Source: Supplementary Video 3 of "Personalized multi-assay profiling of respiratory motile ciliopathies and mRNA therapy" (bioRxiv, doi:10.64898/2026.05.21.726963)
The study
The authors grow human nasal epithelial cells from nasal brushings of healthy people and people with primary ciliary dyskinesia into highly ciliated cultures, and measure motile cilia function with several 2D and 3D assays.

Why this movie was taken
It belongs to the description of apical-out nasal organoids (AONOs), used as a 3D readout of cilia activity. Differentiated 2D cell layers are broken into fragments, kept on an orbital shaker without matrix so that cilia face outwards, then embedded in a 4 µL Matrigel droplet in a 96-well plate (50% Matrigel is the standard). One bright-field panel, no fluorescent marker. The assay is normally recorded at 2.5x for 30 s per well; this file has 31 frames, but no clock or scale bar is printed. The caption gives only the video number; the donor is not stated (probably healthy, from where it is cited), and no treatment is stated.

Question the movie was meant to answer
Do the individual organoids in the droplet move during the recording, and if so, how, and how much does this differ between organoids?

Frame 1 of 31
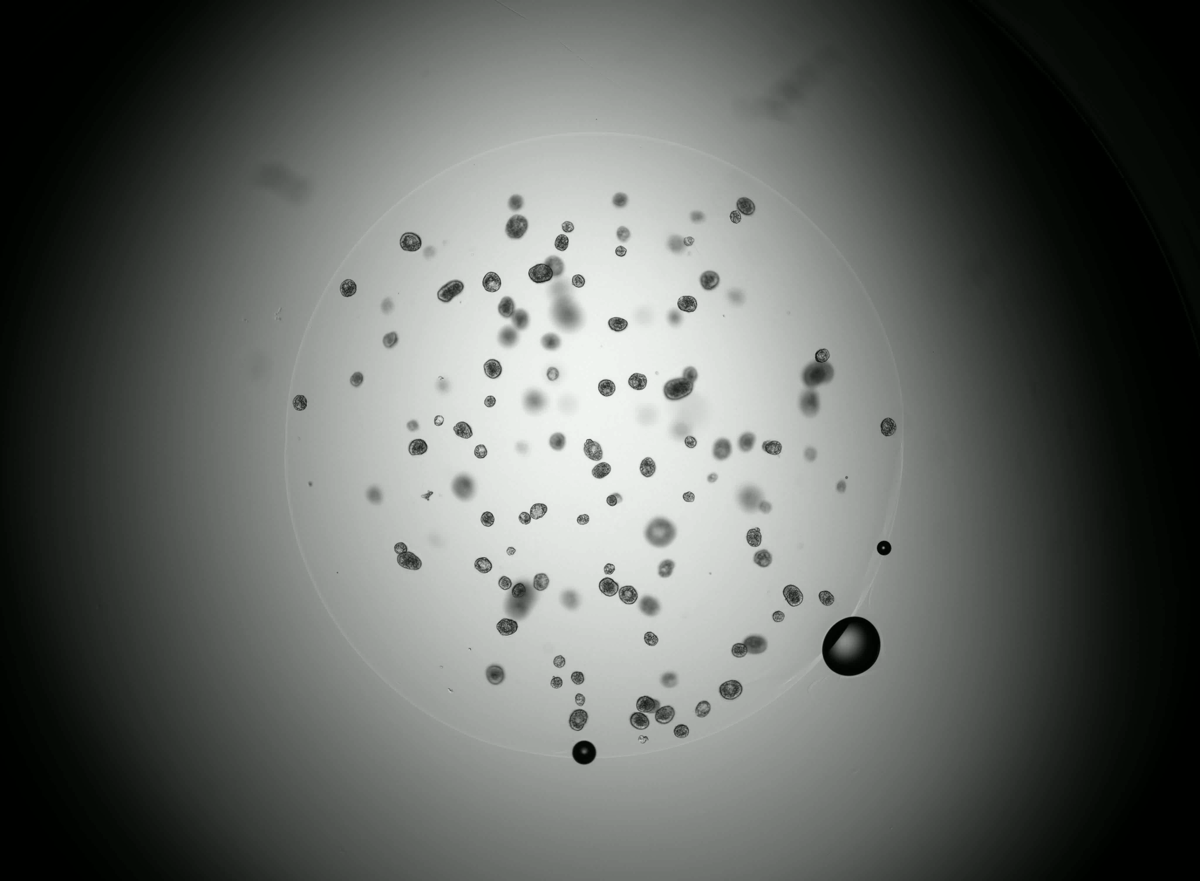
Each of the roughly one hundred bodies in this Matrigel droplet is a small, closed nasal epithelium turned inside out: its apical surface, with the motile cilia, should face the gel, and its basal side the interior. In airway epithelium, multiciliated cells sit among secretory and basal cells, joined by junctions into one sheet. Dynein arms, fuelled by ATP, slide the microtubule doublets of each axoneme so that the cilia beat, at about 9 Hz in healthy nasal spheroids against about 2.4 Hz across a small PCD group [PMC5364668]. In the nose, this moves mucus over fixed tissue. Here the tissue itself is loose, so the reaction to the beat can turn or push the organoid, while the surrounding gel resists, probably favouring spinning in place over travel. Net motion should depend on how many cilia beat, how well their directions align, the organoid's shape and its grip on the gel; defective dynein arms, as in many PCD cases, would weaken it.

The organoids look compact and intact, mostly round or oval with a few elongated. Some have a darker rim around a paler centre, consistent with an epithelial wall around a cavity. They lie singly or touching, at different depths, hence the blurred ones. Individual cilia are not resolved, and one frame cannot show motion, so their activity is still unknown.

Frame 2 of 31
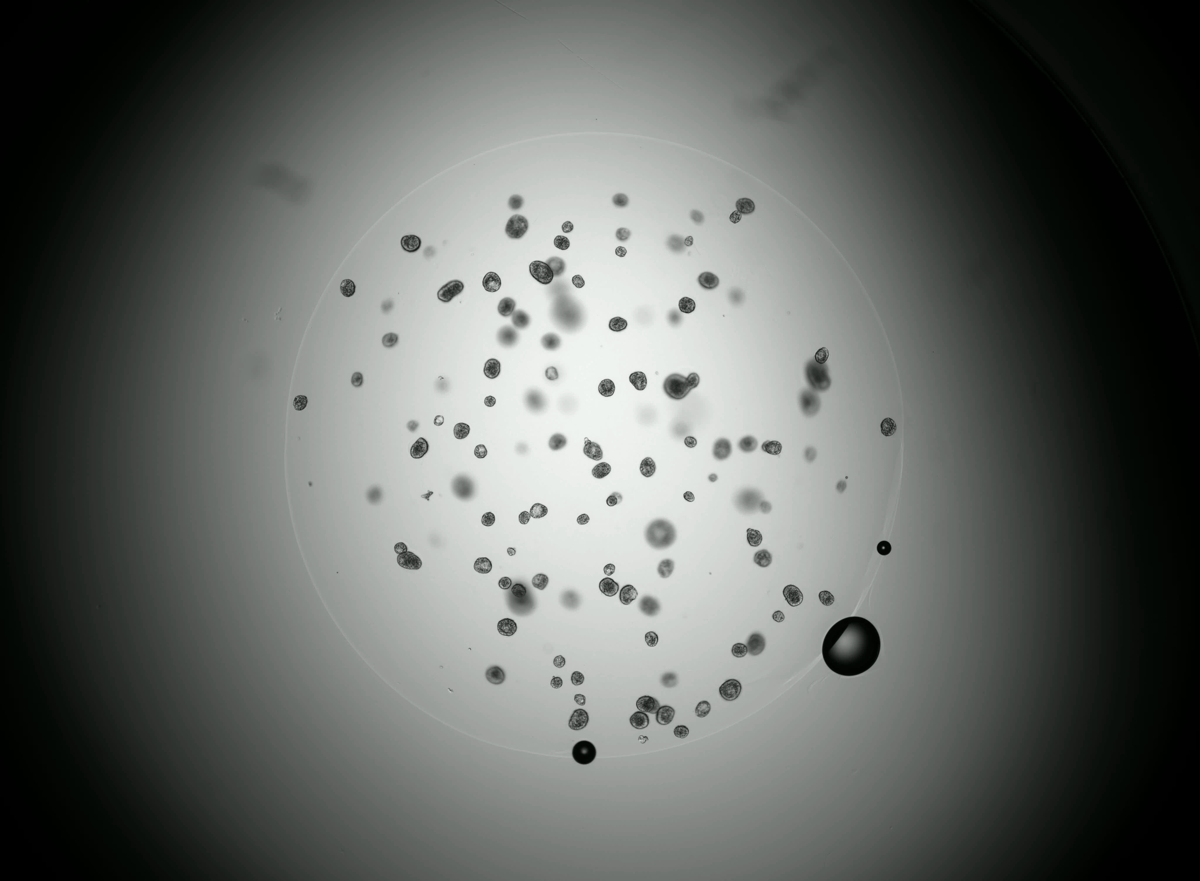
Many organoids are turning where they sit, each in its own way, so the first sign of ciliary activity is rotation rather than travel. An oval organoid in the upper part of the droplet swings its long axis from nearly level to steeply tilted, and another at the left turns more upright. Others change outline, one from oval to nearly round, as expected if a lopsided body also turns out of the focal plane; active shape change by the epithelium is less likely. Their centres barely shift, and the droplet edge and air bubbles stay put, which argues against stage drift or bulk flow of the gel.

Probably the beating cilia on each surface add up to a net torque, while Matrigel holds the organoid in its pocket. The elongated organoid at the upper left keeps both its orientation and the pattern of dark and pale patches inside it, so it is not visibly spinning about its long axis either; its forces may cancel or its grip may be tighter. Two frames cannot give direction or speed.

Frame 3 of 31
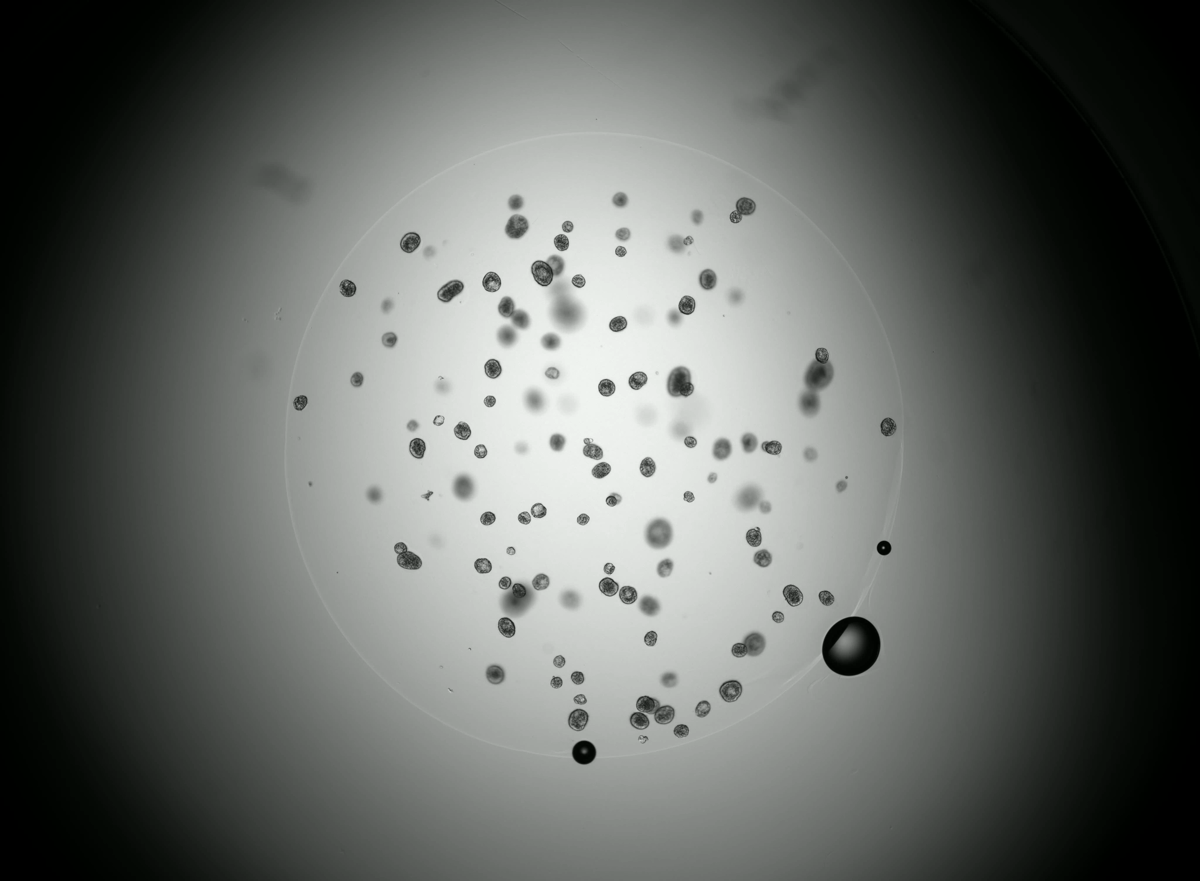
Rotation continues, and one two-lobed organoid right of the droplet's centre now shows a body turning in three dimensions. Its small lobe moves from the upper right of the large one to its lower right, partly overlapping it, while the centre barely shifts. The lobes are probably joined, so cilia on either could turn both; a small neighbour slipping across the surface is less likely.

Oval organoids also reorient: one at the upper right goes from nearly level to upright, and another at the lower left steepens. A large blurred one at the lower left tilts the other way while the sharp organoid overlapping it changes little, which suggests separate torques rather than shared flow. The elongated organoid at the upper left again keeps its orientation and inner pattern. In a touching pair at the lower left, the larger member has tilted by a few degrees while its small partner keeps its pose, so it may be turning slowly.

No clock shows whether the frames are evenly spaced, so these turns cannot be given a duration, and their direction remains ambiguous at this spacing.

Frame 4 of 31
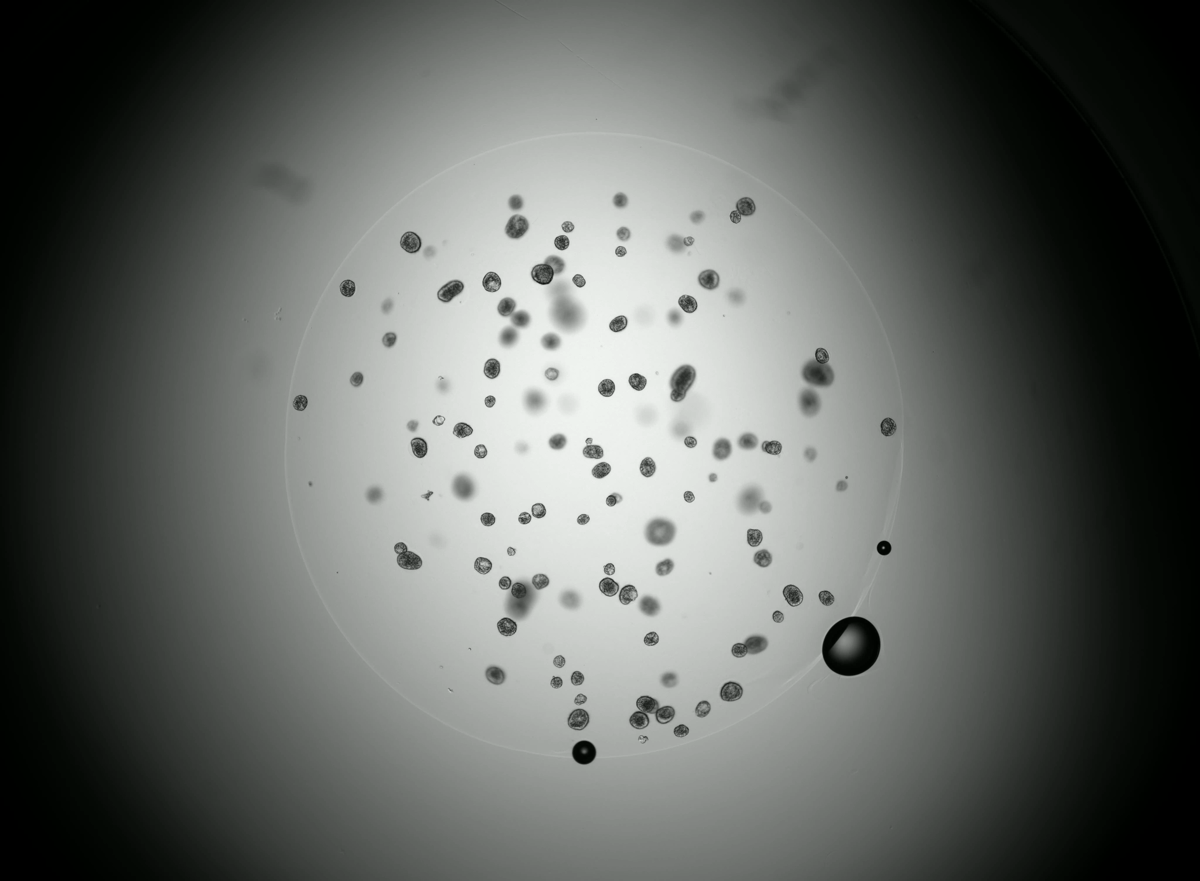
The organoids keep turning in their pockets, and the two-lobed one right of centre now gives the best evidence that its lobes form one body. Its small lobe has passed from the lower right to the lower left of the large lobe, whose long axis tilts to stay in line with it, so a neighbour merely slipping across the surface looks less likely. Its successive positions fit clockwise turning, though coarse sampling could still mislead.

Other organoids appear to tumble out of plane: ovals at the upper left and lower left now look nearly round, while a round one at the lower right becomes a narrow oval beside a stationary neighbour. Such opposite changes favour rigid rotation over collective shape change. A large blurred organoid at the right swings from upright towards level; the small organoid above it also turns, so only its slowly changing lower neighbour hints that coupling through the gel is weak.

The elongated organoid holds still for a third interval, which points to persistently low net torque or tighter grip, not necessarily immotile cilia: healthy nasal spheroids can beat without rotating [PMC5364668]. The touching pair's larger member creeps further round, about ten degrees since the first frame.

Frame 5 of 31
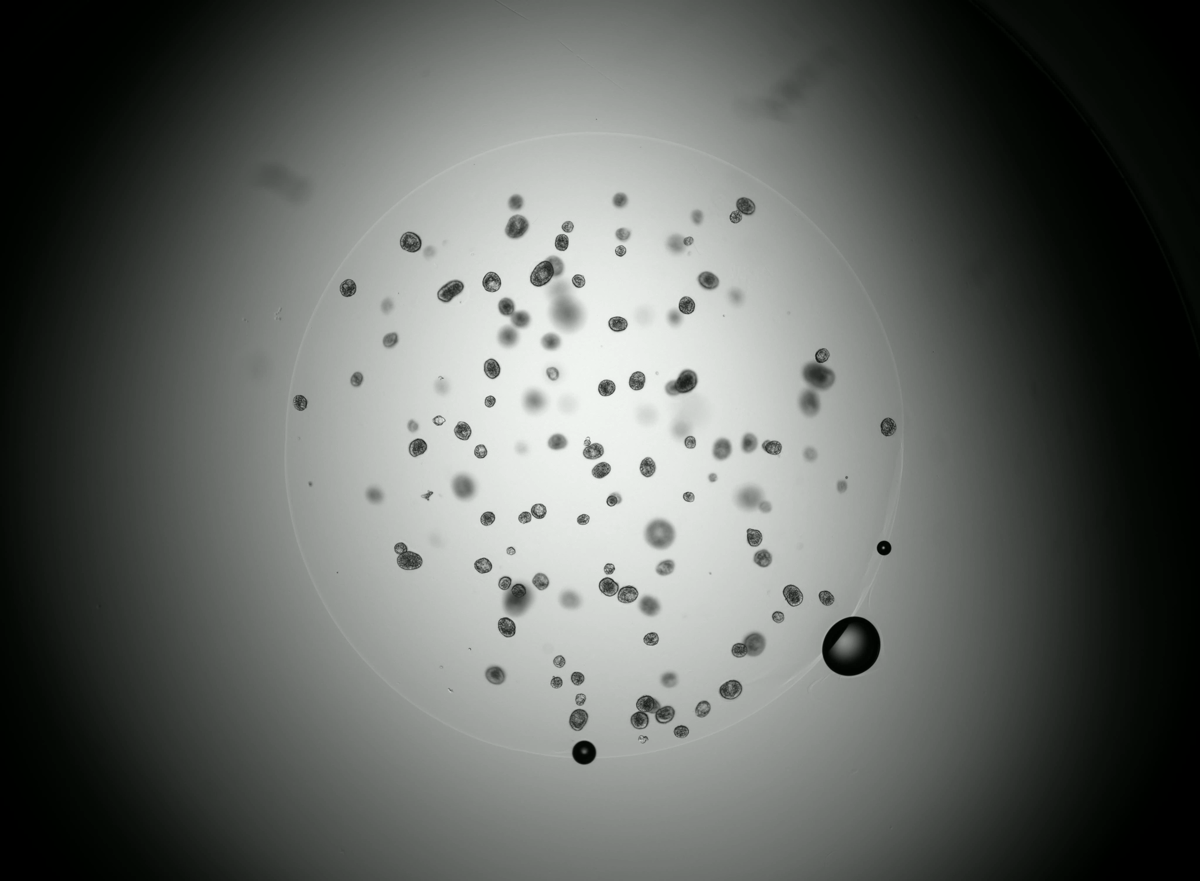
The cilia keep the organoids turning, and the two-lobed body right of centre goes on clockwise. Its small lobe moves from the lower left of the large lobe to its left, about a quarter-turn and roughly twice the step of each earlier interval; either it sped up or this interval was longer. The small lobe also blurs while the large one sharpens and looks shorter, so the body is probably tipping through depth as well as turning in the image plane. That suggests an oblique rotation axis, set by how the ciliary forces are distributed over a lopsided surface. A steady turn fits sustained torque better than random jostling.

Others tumble too. A round organoid near the top becomes a long oval, and a large blurred one at the lower left shortens among small neighbours that also change their faces. A blurred oval at the right swings upright as an adjacent one holds still. The elongated organoid still keeps its orientation, while the touching pair's larger member tilts on by several degrees. Across the droplet, organoids still do not travel, consistent with Matrigel confining them while permitting rotation.

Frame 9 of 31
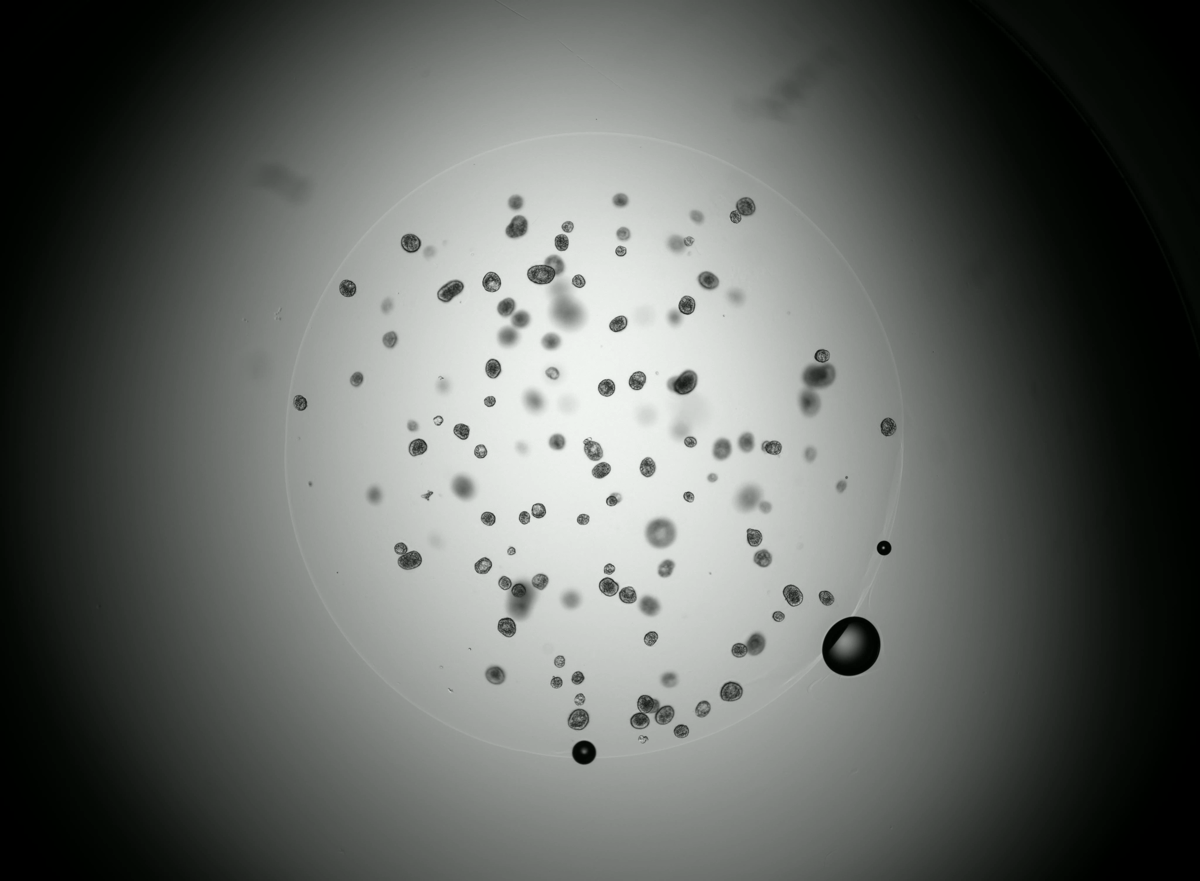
Sustained ciliary torque now carries the two-lobed organoid right of the droplet's centre through about one full turn. Its small lobe goes from the left of the large one over the top, to the right, to the lower left and back to the left. If these frames are about a second apart, that is roughly four seconds per turn, or about forty normal beats.

Two other organoids seem to stop at once. A knobbed one at the right and a blurred one near the lower left flipped between two faces up to frame 4, yet show nearly one face from frames 5 to 9. The blurred organoid near the large bubble, meanwhile, now runs through its views as round, upright, level, the reverse of its first order. Unlinked organoids changing together, just as the two-lobed one doubled its step, are best explained by longer frame intervals, about twice the first three, not by a biological switch. The 'stopped' pair may then be making about one whole turn between frames, and the organoid near the bubble probably turns faster than its three-frame rhythm suggests.

The elongated organoid stays truly fixed at both spacings. The touching pair's larger member turns another fifteen degrees or so, a slow rotation.

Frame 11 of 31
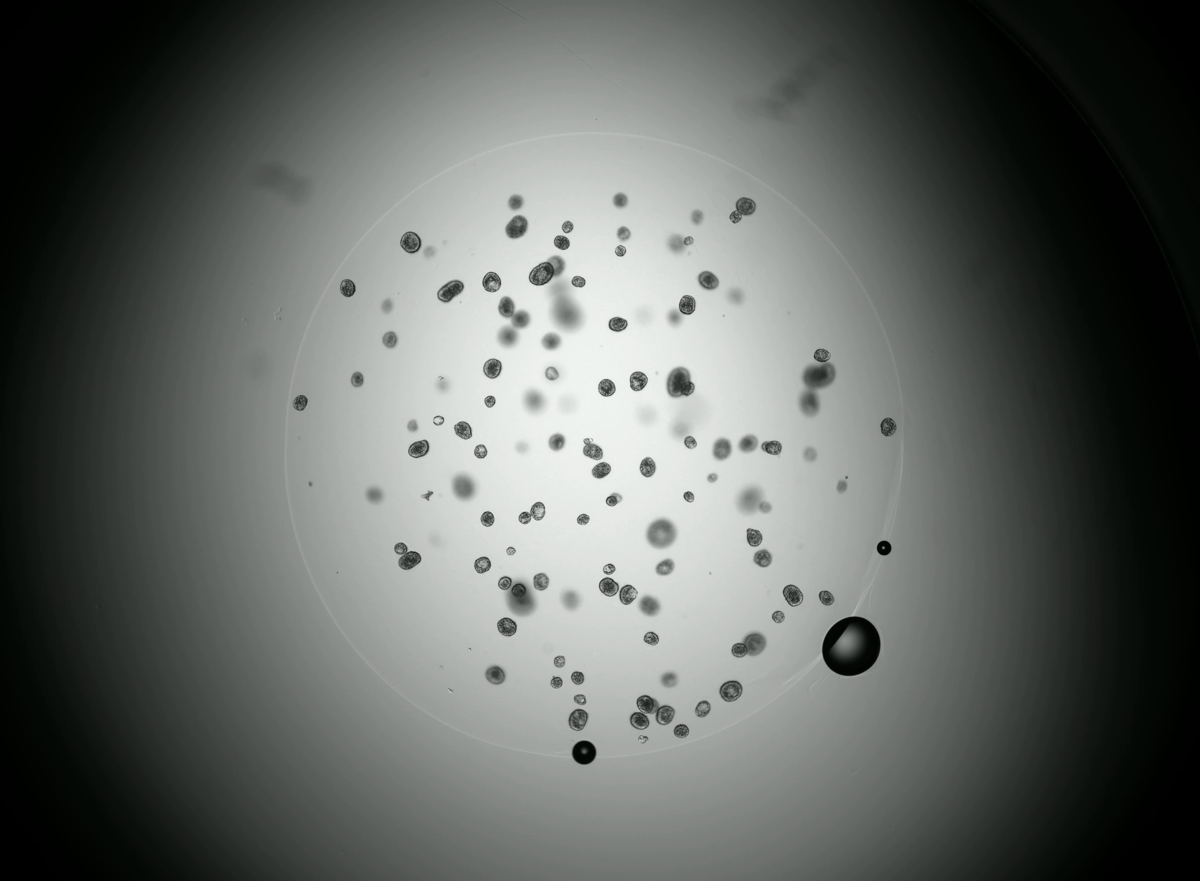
The torque on at least two organoids now looks steady over several turns, because they keep repeating their own cycles. In the two-lobed organoid right of the droplet's centre, the small lobe moves from the left of the large one to its upper right and then its lower right, so turns of about four frames persist. The blurred organoid near the large bubble goes from upright to level to round, completing a second three-frame cycle, although similar-looking ends could hide half-turns and sparse sampling could hide faster ones.

In multiciliated epithelia generally, basal bodies anchor cilia and set the beat direction; a lasting pattern of this kind probably keeps each organoid's torque constant, whereas irregular beating or stick-slip in the gel should blur the rhythm.

The large oval near the top still tumbles, and the large blurred one at the lower left swings its tilt while the small organoids around it turn too. The touching pair's larger member rises by about ten degrees more while its small partner keeps its pose. The elongated organoid remains fixed.

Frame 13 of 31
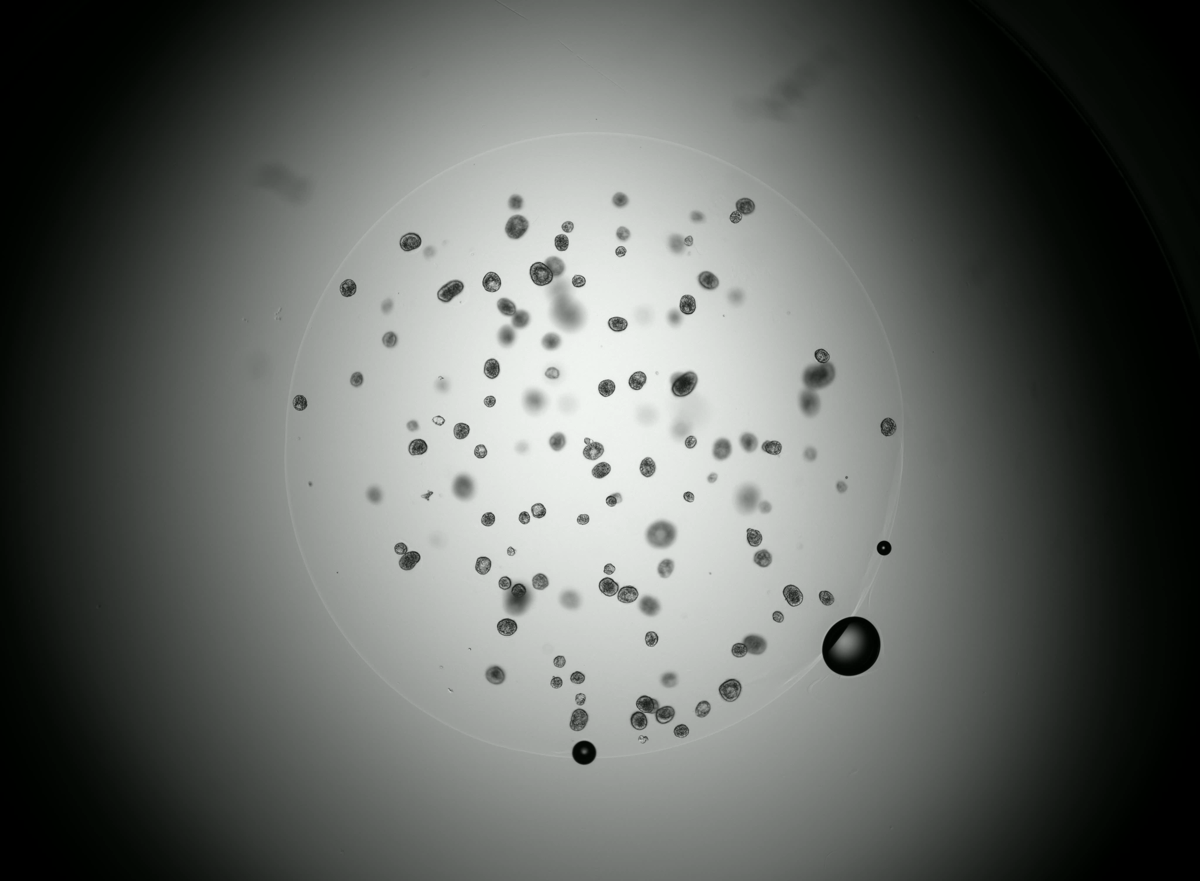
The cilia keep driving the two-lobed organoid right of the droplet's centre around a stable axis, repeating its tilt through depth as well as its turn. Its small lobe swings from the lower right to the lower left, stretching the outline, then blurs behind the upper left of the large lobe, leaving a short, compact oval, slightly further round than four frames ago; a turn therefore takes a little under four frames. At this scale viscous drag leaves no useful coasting, so each cycle needs ongoing ciliary work. A force pattern anchored in the epithelium, turning with the body, would probably hold the axis steady; a wandering pattern should make it drift.

The blurred organoid near the large bubble goes from round to upright to level, again fitting its three-frame cycle, though aliasing remains possible. An oval at the left goes from nearly level to upright to rounder. The elongated organoid still holds its orientation and inner pattern. The touching pair's larger member has now risen some fifty degrees since the start, far slower than its neighbours but plainly turning.

